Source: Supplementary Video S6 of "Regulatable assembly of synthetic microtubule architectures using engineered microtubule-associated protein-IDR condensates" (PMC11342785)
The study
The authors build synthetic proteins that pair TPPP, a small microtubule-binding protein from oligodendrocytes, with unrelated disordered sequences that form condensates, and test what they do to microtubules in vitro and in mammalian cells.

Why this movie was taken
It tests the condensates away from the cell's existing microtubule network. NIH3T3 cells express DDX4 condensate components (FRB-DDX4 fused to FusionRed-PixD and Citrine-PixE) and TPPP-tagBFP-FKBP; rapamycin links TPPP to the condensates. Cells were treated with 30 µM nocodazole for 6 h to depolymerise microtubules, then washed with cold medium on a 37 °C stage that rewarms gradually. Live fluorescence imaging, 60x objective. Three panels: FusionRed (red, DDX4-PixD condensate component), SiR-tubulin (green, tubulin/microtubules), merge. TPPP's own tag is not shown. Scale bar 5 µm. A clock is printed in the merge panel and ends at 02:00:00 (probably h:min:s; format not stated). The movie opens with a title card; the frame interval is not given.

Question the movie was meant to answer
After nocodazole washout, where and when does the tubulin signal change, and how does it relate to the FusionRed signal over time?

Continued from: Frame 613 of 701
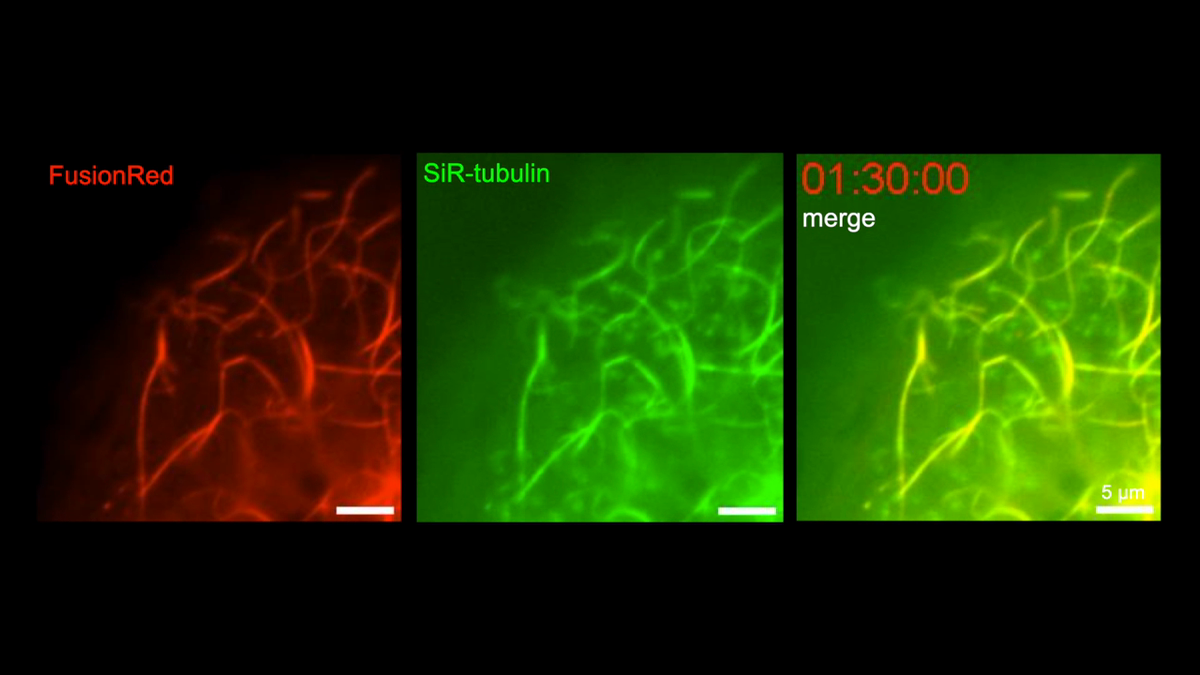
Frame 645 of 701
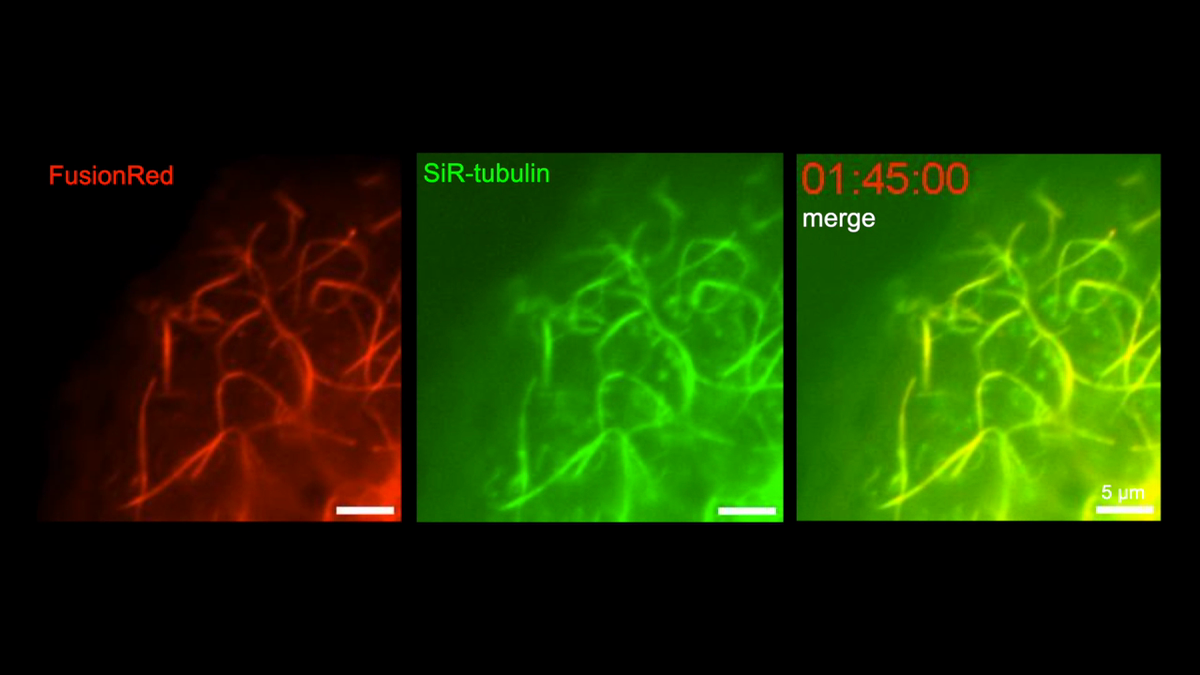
The cell keeps remaking the joints of its mesh while its best-bundled cable persists and becomes part of a smoother, longer structure. Between 01:30 and 01:45, the angular link at the cable's outer end straightens and thickens into a sinuous bundle running toward the cell edge, where several arms meet at a small node. End-to-end joining or realignment by TPPP-DDX4 is probable, though growth could contribute.

The long curved arm no longer reaches the old lower-star site: a separate, straight bundle about 6 µm long stands there, its outer end beside the angular bundles. Severing, local depolymerisation or sliding apart of overlapping filaments could explain this. The sharp-cornered arch has rounded, and the long inner bundle, nearly straight before, now bows where it meets the cable, as expected if forces on the bundles shift as their joints change.

Below the arch, a fan of tubulin bundles is clearer. DDX4-PixD follows most bundles with no large droplets re-forming, so new junctions this late need not mark condensate nucleation.

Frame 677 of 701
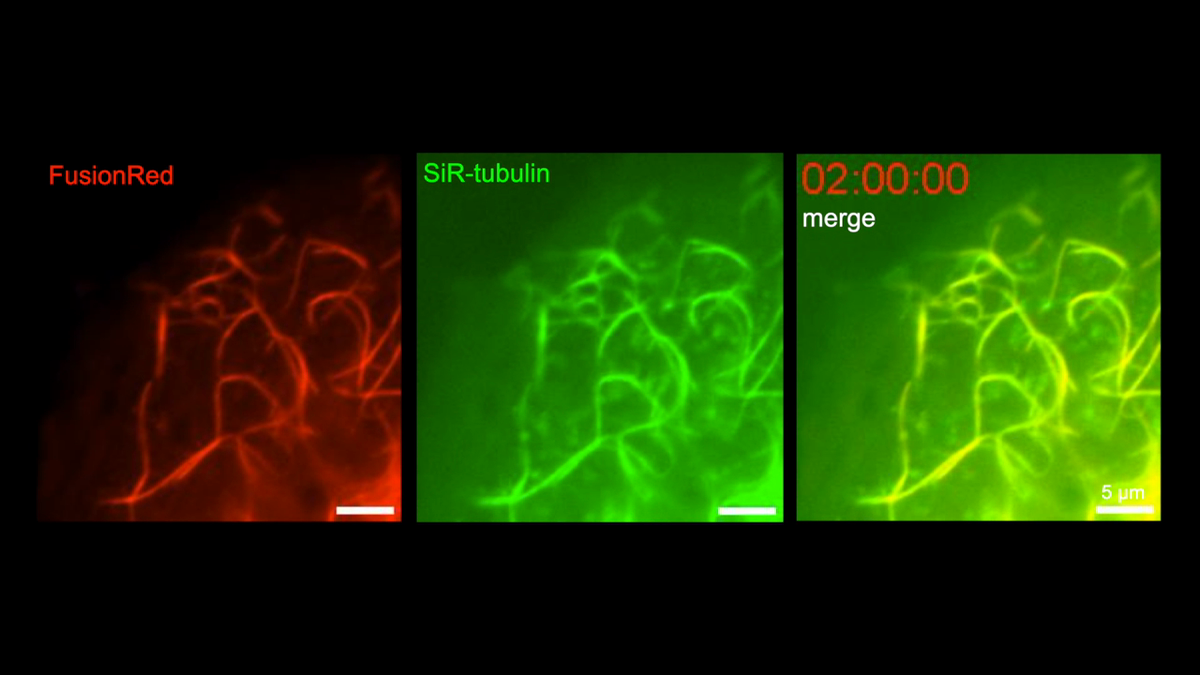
The cell ends this sequence still remaking its mesh, strengthening some bundles while releasing their partners. Between 01:45 and 02:00, the two prongs of the angular bundle close into one thicker bundle, as expected if TPPP-DDX4 zippers them together. The thick cable bows further and separates into two close strands, and its inner end now curves towards the base of the rounded arch. It no longer visibly connects to the long bundle from deeper in the cell, although it stays continuous with the sinuous bundle leading toward the edge. Even this cable's links and packing are therefore changeable; sliding, severing, local depolymerisation or focus could explain the losses.

DDX4-PixD still coats most bundles, and no large droplets have re-formed. Across this cell, dispersed droplets gave way to many scattered, condensate-coated bundles without a single aster, which fits local nucleation plus bundling. However, rods present at clock zero and 15-minute gaps leave capture of existing polymer possible, and SiR-tubulin may itself have stabilised the lattice.

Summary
Nocodazole washout freed tubulin to polymerise in cells whose rapamycin-linked TPPP-DDX4 condensates had already formed. In the first cell, filaments were not visible at 00:00 (h:min). By 00:15, one juxtanuclear aster had formed where tubulin and DDX4-PixD overlapped, a weaker tubulin patch lay over condensate material in the nuclear area, and about half of the in-focus droplets carried a small rise in tubulin. In-focus round droplets fell from about 100 at 00:00 to 25 at 01:00 and 15 at 01:45, as DDX4-PixD came to coat a perinuclear network. This network condensed into a cage that opened by 08:45, had nearly closed again by 19:15, and elongated with the cell.

The second cell's periphery already held short, condensate-coated rods at clock zero, and most of its droplets held weak tubulin spots. By 00:15 it had longer bundles and several star-like arrays. From 00:30 to 02:00, the bundles joined into a mesh whose connections kept changing, while droplets gave way to coated polymer.

Probably condensates concentrate tubulin and help seed filaments, then spread along the growing lattice as tethered TPPP binds and crosslinks it. Motors and cortical forces could bend and rearrange the bundles. TPPP itself was not imaged, and SiR-tubulin may have promoted assembly or stability. Its background also rose outside the second cell, so filament shape is firmer evidence of assembly than brightness.

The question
The movie answers this partly. It clearly shows tubulin polymer increasing within 15 minutes, mainly at one juxtanuclear site in the first cell (frame 153) and at several peripheral sites in the second (frames 415 and 439). FusionRed shifts from droplets to bundles alongside this growth, mostly by 01:00 in the first cell (between frames 153 and 225) and by 00:30–00:45 in the second (frames 473 and 507), and remains there.

Nucleation from condensates is not proven. The 15-minute gaps hide initiation, few droplets grow visible filaments, the first aster could be centrosomal, and the second cell begins with rods. In the paper's Movie S4, where the network is intact at time zero and a perinuclear ring is already present, droplets also give way to coated bundles within 45 minutes. Transfer onto bundles therefore needs no new nucleation, and capture and bundling of filaments made elsewhere remain possible. Prolonged association with FusionRed is better supported.

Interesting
First, dozens of condensates surrounded the first cell's aster and about half carried some tubulin, yet only one site had clear rays. Centrosome docking or differences in TPPP loading could explain this. I am confident of the unevenness, not its cause. Imaging TPPP-tagBFP, γ-tubulin and pericentrin every few seconds, with and without centrinone, would test it.

Second, the cage opened, nearly closed and elongated with the cell, suggesting crosslinks that hold yet yield. I am moderately confident, because focus may contribute to the gap, and the ring in Movie S4 shows that the perinuclear layout does not depend on regrowth from condensates. Z-stacks, no-rapamycin controls and a directly labelled tubulin without SiR would test this, and would place the short bundles in the nuclear area inside, above or below the nucleus.

Third, the second cell's bundles bent sharply and swapped partners while its thick cable persisted, so junctions may turn over faster than well-bundled segments. Rearrangement is clear; its mechanism is a guess. Photobleaching DDX4-PixD and tubulin at junctions and along cables, with dynein, kinesin or myosin inhibition, would separate exchange from applied force.

